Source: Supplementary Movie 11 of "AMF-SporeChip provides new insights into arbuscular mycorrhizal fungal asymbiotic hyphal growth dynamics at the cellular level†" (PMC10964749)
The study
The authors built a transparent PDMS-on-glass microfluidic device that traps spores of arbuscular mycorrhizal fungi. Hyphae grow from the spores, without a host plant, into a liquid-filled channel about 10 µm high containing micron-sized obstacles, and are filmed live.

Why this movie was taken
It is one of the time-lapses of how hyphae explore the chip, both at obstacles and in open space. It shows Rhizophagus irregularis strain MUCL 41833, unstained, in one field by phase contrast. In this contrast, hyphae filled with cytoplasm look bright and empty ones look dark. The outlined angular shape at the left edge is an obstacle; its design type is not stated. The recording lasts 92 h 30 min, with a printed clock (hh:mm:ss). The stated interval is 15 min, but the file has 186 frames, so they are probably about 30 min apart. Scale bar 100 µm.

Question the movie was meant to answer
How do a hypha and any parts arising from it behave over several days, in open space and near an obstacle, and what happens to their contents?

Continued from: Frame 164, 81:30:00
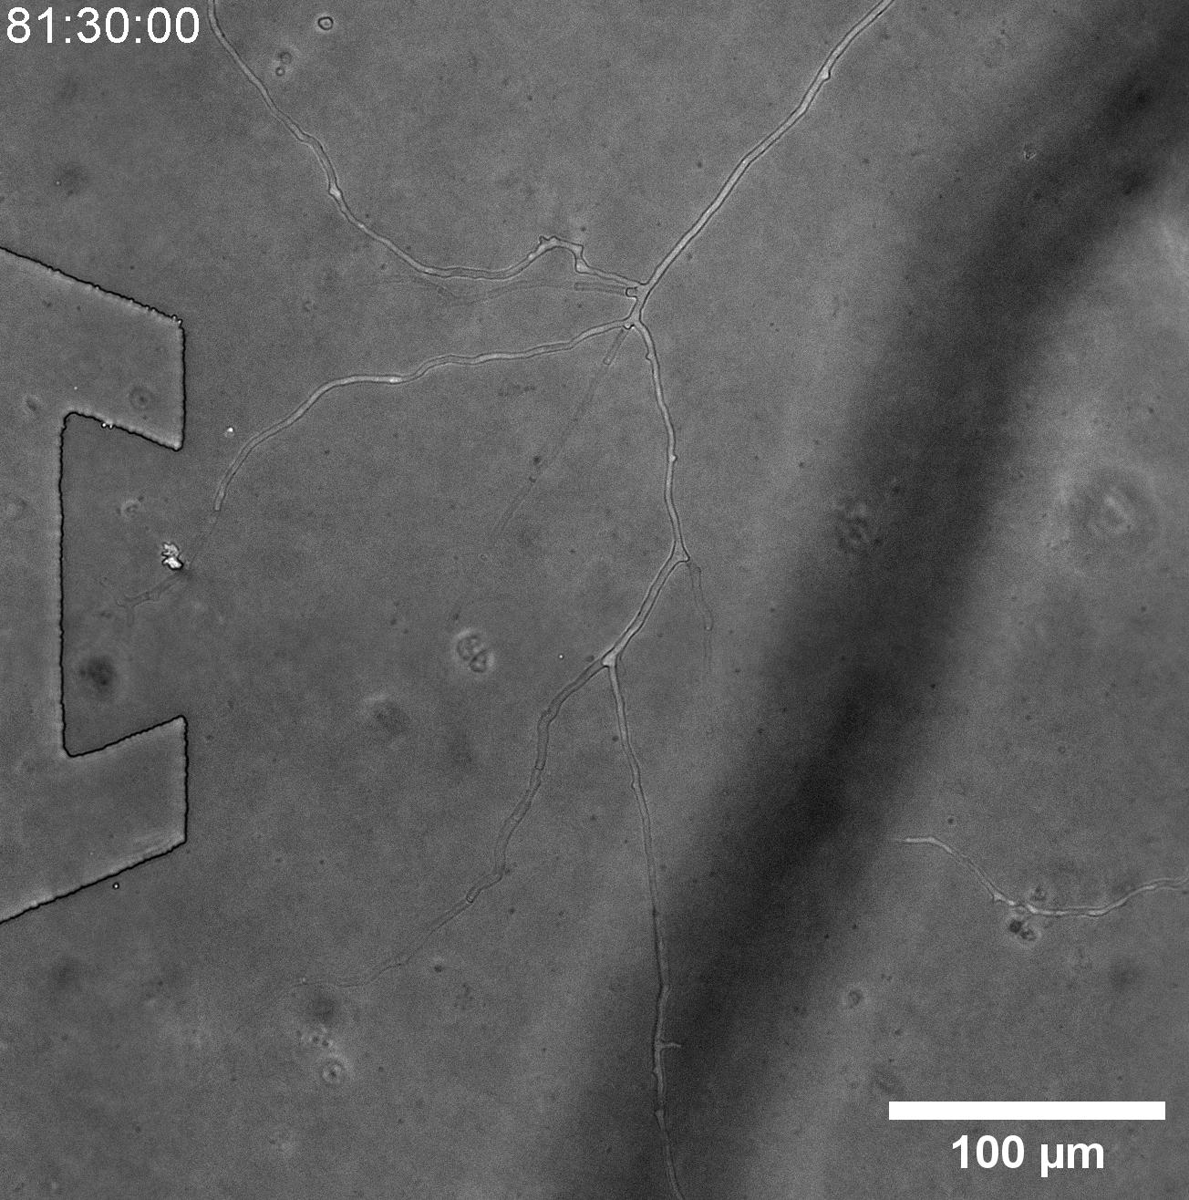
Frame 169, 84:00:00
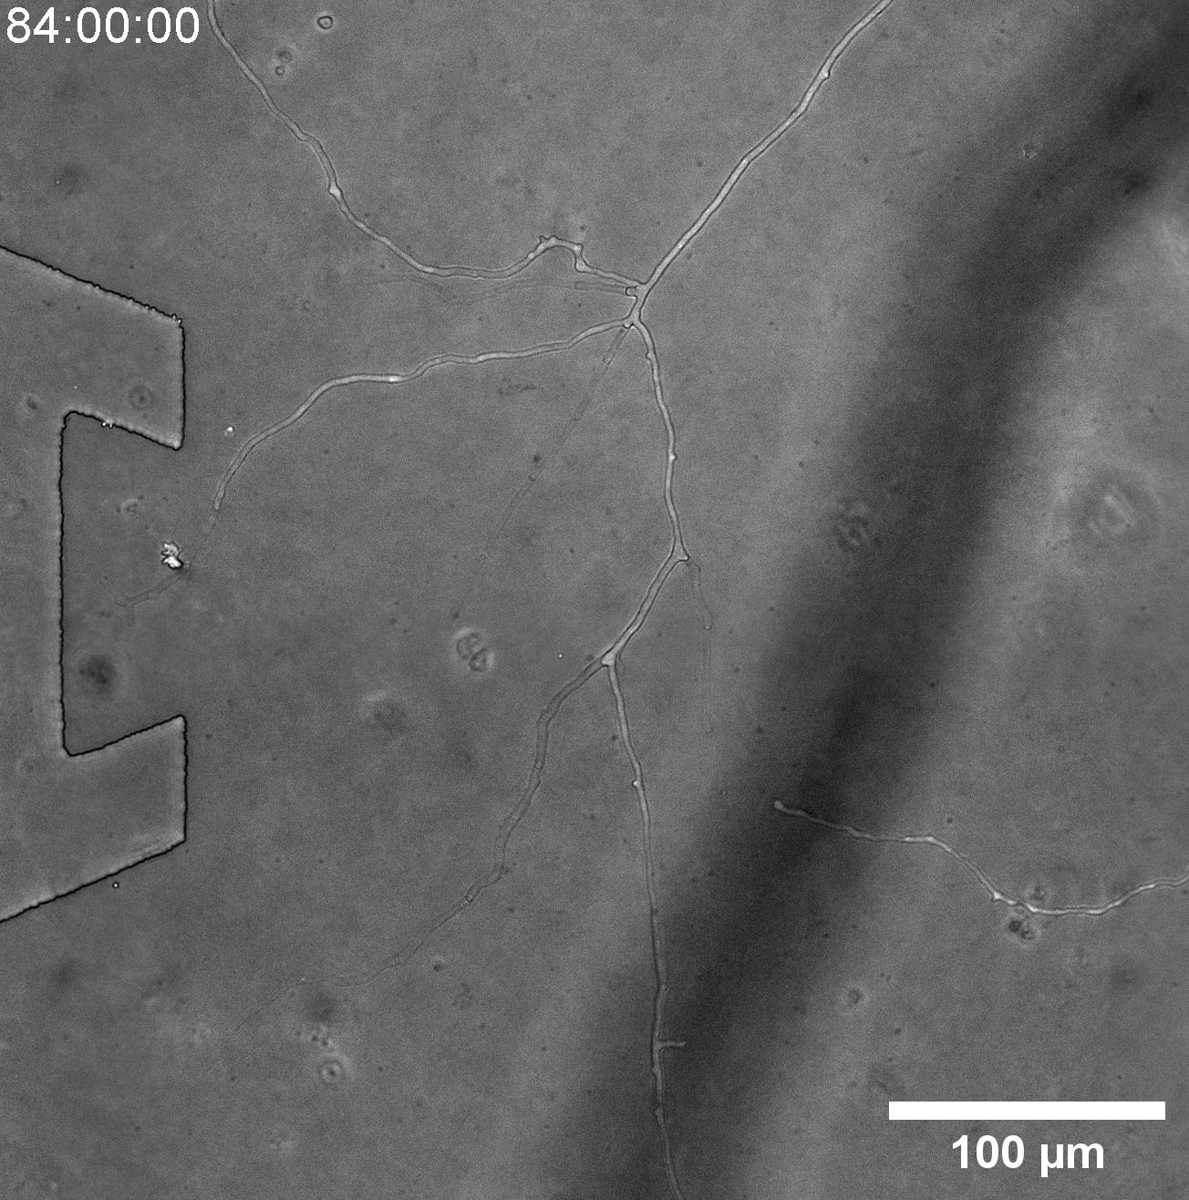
The newcomer hypha has restarted polar growth after a pause, crossing the open space toward the older network, where a bright swelling is forming ahead of contact. Its tip barely moved until about 82:00, then gained about 45 µm by 84:00, in half-hourly steps rising from 7–8 µm to 13–14 µm. That is about half the pace of the fast tips seen earlier but repeats their build-up after a pause, probably as vesicle delivery to the apex recovers. The filled tube shows clearly within the dark shading, so its earlier end was probably a real stop, and the fading advance I noted was temporary.

The tip now carries a bright, rounded end about 50 µm from the distal branch. On that branch, at about the same distance from the tip, a slight irregularity in the wall has brightened into a knob since 82:30. It could be an incipient branch or a response to the approaching hypha. Compatible hyphae of this species can fuse, and remote sensing between hyphae has been proposed (PMC9938072), but attraction is not shown here.

The lateral stub on the distal branch reaches only about 9 µm, still growing very slowly. The blocked branch's filled end holds, so no further salvage is visible.

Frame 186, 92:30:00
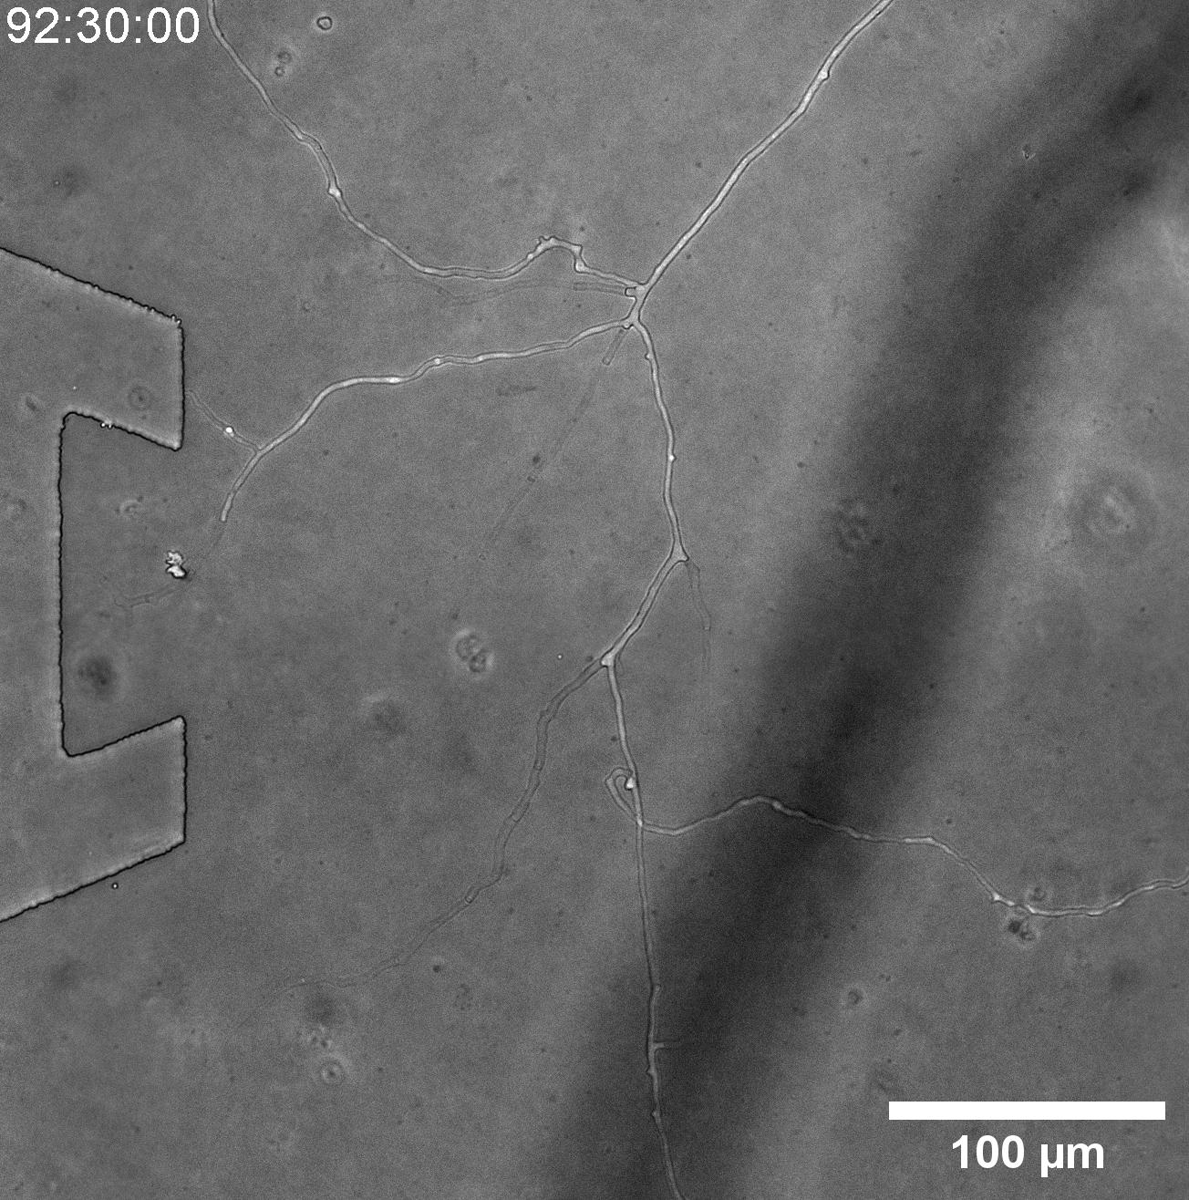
The newcomer hypha has met the older network in what looks like an attempted fusion. Its tip covered the last 50 µm to the distal branch by 85:30, accelerating to about 60 µm/h, crossed it and nudged it sideways by about 3 µm. It then doubled back in a tight hook, closed by 86:00 and stable since, ending on that branch beside the swelling that had formed before contact. Turning back onto this site suggests homing before anastomosis. In other work, compatible hyphae of this species fuse and share cytoplasm and nuclei, but no open connection or flow is resolved here, so thigmotropic curling remains possible.

The lateral stub on the distal branch sped up to about 22 µm by 90:00, then drained by 91:00. The once-blocked branch sprouted a side branch by 89:30, 25–30 µm behind its filled end, so its long hold was not permanent abandonment. This tip touched the obstacle's outer face by 92:00. By 92:30 the side branch was about 35 µm long, and the parent hypha and particle had been displaced about 5 µm from their places while the obstacle stayed put. A growing tip is thus pushing against the obstacle for the second time. Exploration, salvage and perhaps reconnection still coexist after four days without a host.

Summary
Without a host, this fungus moves its cytoplasm through a shared tube, filling new tips and emptying old ones. At 0 h a filled parent hypha already ended behind a vacated tube with crossbars, probably septa. By 12 h it had partly refilled or regrown along that path and formed two lateral branches; by 20:30 it had withdrawn, in steps, from one, the outer part of the other and the old stub. A second distal branch emerged by 22:30, extended about 270 µm by 30:30, then emptied to a swelling by about 40:00. From 32:30 to 51:30 three new branches grew. Between 41:30 and 45:30 two ends drew back and refilled together. Two branches left the field, and one hit the obstacle by 49:00, pushed its own hypha back, stalled and partly emptied by 57:00. After a quiet period, withdrawal there resumed after 72:30. A hypha of unknown origin entered by 77:00, crossed the distal branch by 85:30 and hooked back onto it by 86:00. The blocked branch sprouted again by 89:30 and its new tip reached the obstacle by 92:00. Most tubes that emptied stayed empty, while the parent remained filled.

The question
The movie answers this partly. In open space, hyphae advance in bursts of about 30–60 µm/h, pause, branch at or behind stopped ends and withdraw their contents in steps (13:30–16:30, 32:30–34:30), leaving empty walls. Withdrawal can also be reversed: filled hypha re-entered the vacated tube (03:00–05:30) and a branch refilled to its old tip and grew on (44:00–47:30). Contact blocked one tip: it kept adding tube against the wall until 50:30, paused (54:00), then drained locally (57:00, 73:30), while an unobstructed branch grew on until it left the field by 51:30. Retraction also happened repeatedly without contact, so the obstacle is not required for it, and one completed collision cannot show that it caused retraction. Filled and empty states are clear, but where the contents went is not: streaming and nuclei are unresolved, crossbars are only probably septa, and several tips left the field.

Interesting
First, two separate ends retracted at about 42:00 and refilled by 45:30, just before both launched fast growth. A pressure or supply change shared through the parent could coordinate them. Confidence in the timing is high, in the cause low. Imaging every minute with a live nuclear or lipid dye, while following the spore, would test it.

Second, regrowth repeatedly began at stopped or sealed ends or within about 30 µm behind them (by 07:30, 22:30, 32:30, 37:30, 47:30 and 89:30). A closed end may redirect vesicles to nearby wall. The pattern is fairly secure, the mechanism speculative. Tracking vesicles, or severing a tip with a laser and mapping new branches, would test it.

Third, a swelling brightened on the distal branch from 82:30, before the newcomer arrived, and the newcomer crossed that branch and hooked back beside it (85:30–86:00). This could be signalling and homing before anastomosis, or a chance branch initial and thigmotropic curling. Confidence in the order and apparent contact is high, in fusion low. Dye transfer or nuclear movement at the contact would show an opening; comparing compatible and incompatible strains would test recognition.

